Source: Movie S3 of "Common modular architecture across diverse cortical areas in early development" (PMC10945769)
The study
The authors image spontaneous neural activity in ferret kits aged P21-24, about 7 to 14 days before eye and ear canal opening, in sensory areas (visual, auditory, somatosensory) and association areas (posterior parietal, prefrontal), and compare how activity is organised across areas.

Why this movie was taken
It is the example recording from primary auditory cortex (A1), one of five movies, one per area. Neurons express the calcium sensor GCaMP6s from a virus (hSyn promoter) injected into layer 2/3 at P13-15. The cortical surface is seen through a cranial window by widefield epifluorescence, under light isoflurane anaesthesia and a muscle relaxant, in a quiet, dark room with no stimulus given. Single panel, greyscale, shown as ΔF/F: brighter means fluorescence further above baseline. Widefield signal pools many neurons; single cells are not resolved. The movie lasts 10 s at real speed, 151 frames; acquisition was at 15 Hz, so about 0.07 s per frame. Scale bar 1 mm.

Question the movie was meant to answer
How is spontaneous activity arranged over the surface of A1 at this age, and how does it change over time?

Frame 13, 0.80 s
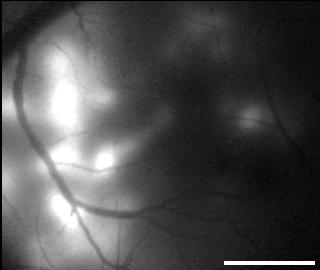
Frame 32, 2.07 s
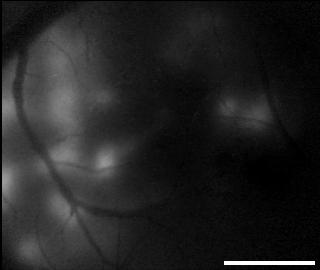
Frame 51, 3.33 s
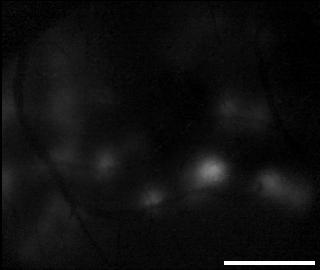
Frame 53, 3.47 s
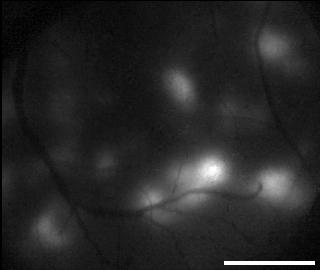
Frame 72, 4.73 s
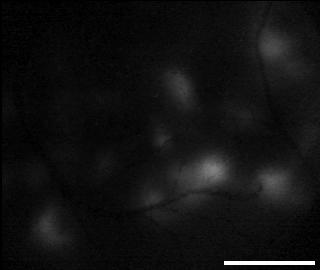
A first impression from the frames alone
The darkest gaps left by the second event become active domains of the third. Seen in frames: while the second event fades (about 1.7-3.1 s), two zones look darkest within the diffuse glow, one beside the first event's strong domain and one between it and the elongated domain. At 3.27-3.47 s third-event domains ignite in or close to both zones. The first event's own site, which had kept flickering, stays dim while third-event domains surround it. Inference: successive events may tile the cortex in complementary patterns, for example because lateral inhibition suppresses neurons in the gaps, which then rebound or are simply better rested. The display clips at baseline, so true suppression below baseline cannot be seen. The farthest domain lit up on residual glow, so complementarity is not complete.

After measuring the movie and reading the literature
Dark gaps do not predict the next activity
In one ten-second film of young ferret auditory cortex, two of six newly active patches began in places that had looked unusually dark, but these places were dark before the event said to have caused it, and over five films newly active patches began no more often in dark places than other quiet tissue would predict.

The claim needs three things: the gaps must be left by the second event, they must predict the next event better than unrelated events, and the signal must truly dip below baseline. The first came out against it for the clearest gaps, the second came out against it, and the third cannot be tested because the movie is clipped at baseline.

Something is there to see. While the second event fades, one dark pocket lies at the elongated patch and another beside the right-hand patch of the third event. Two of six third-event patches start in the darkest 6% of non-bright tissue. But the brightest starts at the 91st percentile and another at the 97th. Distances from patches to brightness minima are shorter than random at frames 9-20 (p=0.002-0.005), not at frames 26-30 where the reader placed the effect (p about 0.18).

Three of seven sites, counting one late patch, were already clearly darker than their surround in frame 1, before the second event. The right-hand dip then keeps nearly the same depth while glow around it rises and falls, so the second event did not create it. The elongated patch's dip does deepen with the glow.

The rule does not repeat. In 24 onsets over five movies, dips predicted the next event no better than other events (mean correlation 0.15 versus 0.14, p=0.75). Separately, 30 of 67 ignition sites were darker than their surround, against 32.7 expected from quiet tissue. Single onsets vary; in two (PFC, PPC) all sites were dark. The measure responds to planted deep dips but could miss shallow ones, and just-active bright tissue was excluded, so plain refractoriness remains untested.

I also tried to explain the dips by processing. The baseline is a 10-23 s moving median, and a simulated centred filter does make dips before events. But this predicts that more active sites look darker, and brightness correlated positively with activity in the rest of the movie for 10 of 12 onsets. So it remains a possible contributor, not the shown cause.

The simplest reading is coincidence within modular activity. The paper reports patterns of about 0.84 mm spacing that vary between events and plots them pooled, not in sequence. The nearest work opened, PMC11109213, supports lateral suppression within events in visual cortex; nothing supported here adds to it. Raw fluorescence and shuffled consecutive pairs among the 1,931 A1 events would settle it.

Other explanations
1. Moving-baseline artefact (about 15% as main cause). My test of it came out against it. For: F0 is a 10-23 s median; a simulated centred filter with assumed traces alone makes a dip of 4-12 grey units before an event; the right-hand dip is near-constant. In A1's right-hand part, early darkness correlates weakly with later activity (rho of early brightness -0.19 with event 3, -0.32 with frames 95-145). Against: it predicts that sites more active in the rest of the movie look darker; the correlation of brightness with rest-of-movie activity was positive for 10 of 12 onsets, A1 included (0.53), mean 0.53 (partly inflated by carry-over). The A1 site with the highest 10-s median (212,170) had no deep dip. Filter alignment is not stated.
2. Lateral inhibition with rebound (about 3%). For: 2 of 6 domains; lateral suppression supported in ferret visual cortex (PMC11109213). Against: dips precede event 2, the brightest domain ignites on bright glow, no repeat. Suppression below baseline and GABA block cannot be tested.
3. Rested tissue or refractoriness (about 8%). For: weak first-event site in event 3. Against: no dark-site excess. The tests exclude still-bright tissue, so simple refractoriness of just-active modules is untested.
4. Fixed low-signal tissue or vessels (about 4%). Against: those sites reach about 160-240 grey levels in event 3.

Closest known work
Nearest opened: PMC11109213 (keyword passages), evidence for local excitation with lateral suppression shaping modules in ferret visual cortex; same proposed mechanism, but within events, not across them. PMC12160389 (opened, keyword passages), within-event sequences in ferret visual cortex; the passages returned do not test gap refilling by the next event. PMC10945769 (source, opened). Not opened, search abstracts only: PMC2098868 and PMC4256014, retinal waves tiling through refractoriness. What is left as new: nothing supported; only an untested idea of complementary succession in A1.

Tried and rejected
My first conclusion, that the moving baseline causes the dips, was dropped as main explanation after the site-level test failed. Raw ignition-map correlations of -0.44 to -0.70 in PPC are negative by construction because the previous event decays; after correction and masking the three PPC values became 0.16, not retested, and -0.17. The masked statistic finds visible carry-over (0.7-0.9 in several V1 and S1 pairs) and responds to planted 40% dips (S1 0.11 to -0.17, PFC 0.17 to -0.23), but 10% dips move it only 0.03-0.08, so a weak effect could be missed. A1 onsets after frame 90 were untestable as most pixels are at zero. The rho of 0.96 with event 2 in a check is circular and not used.

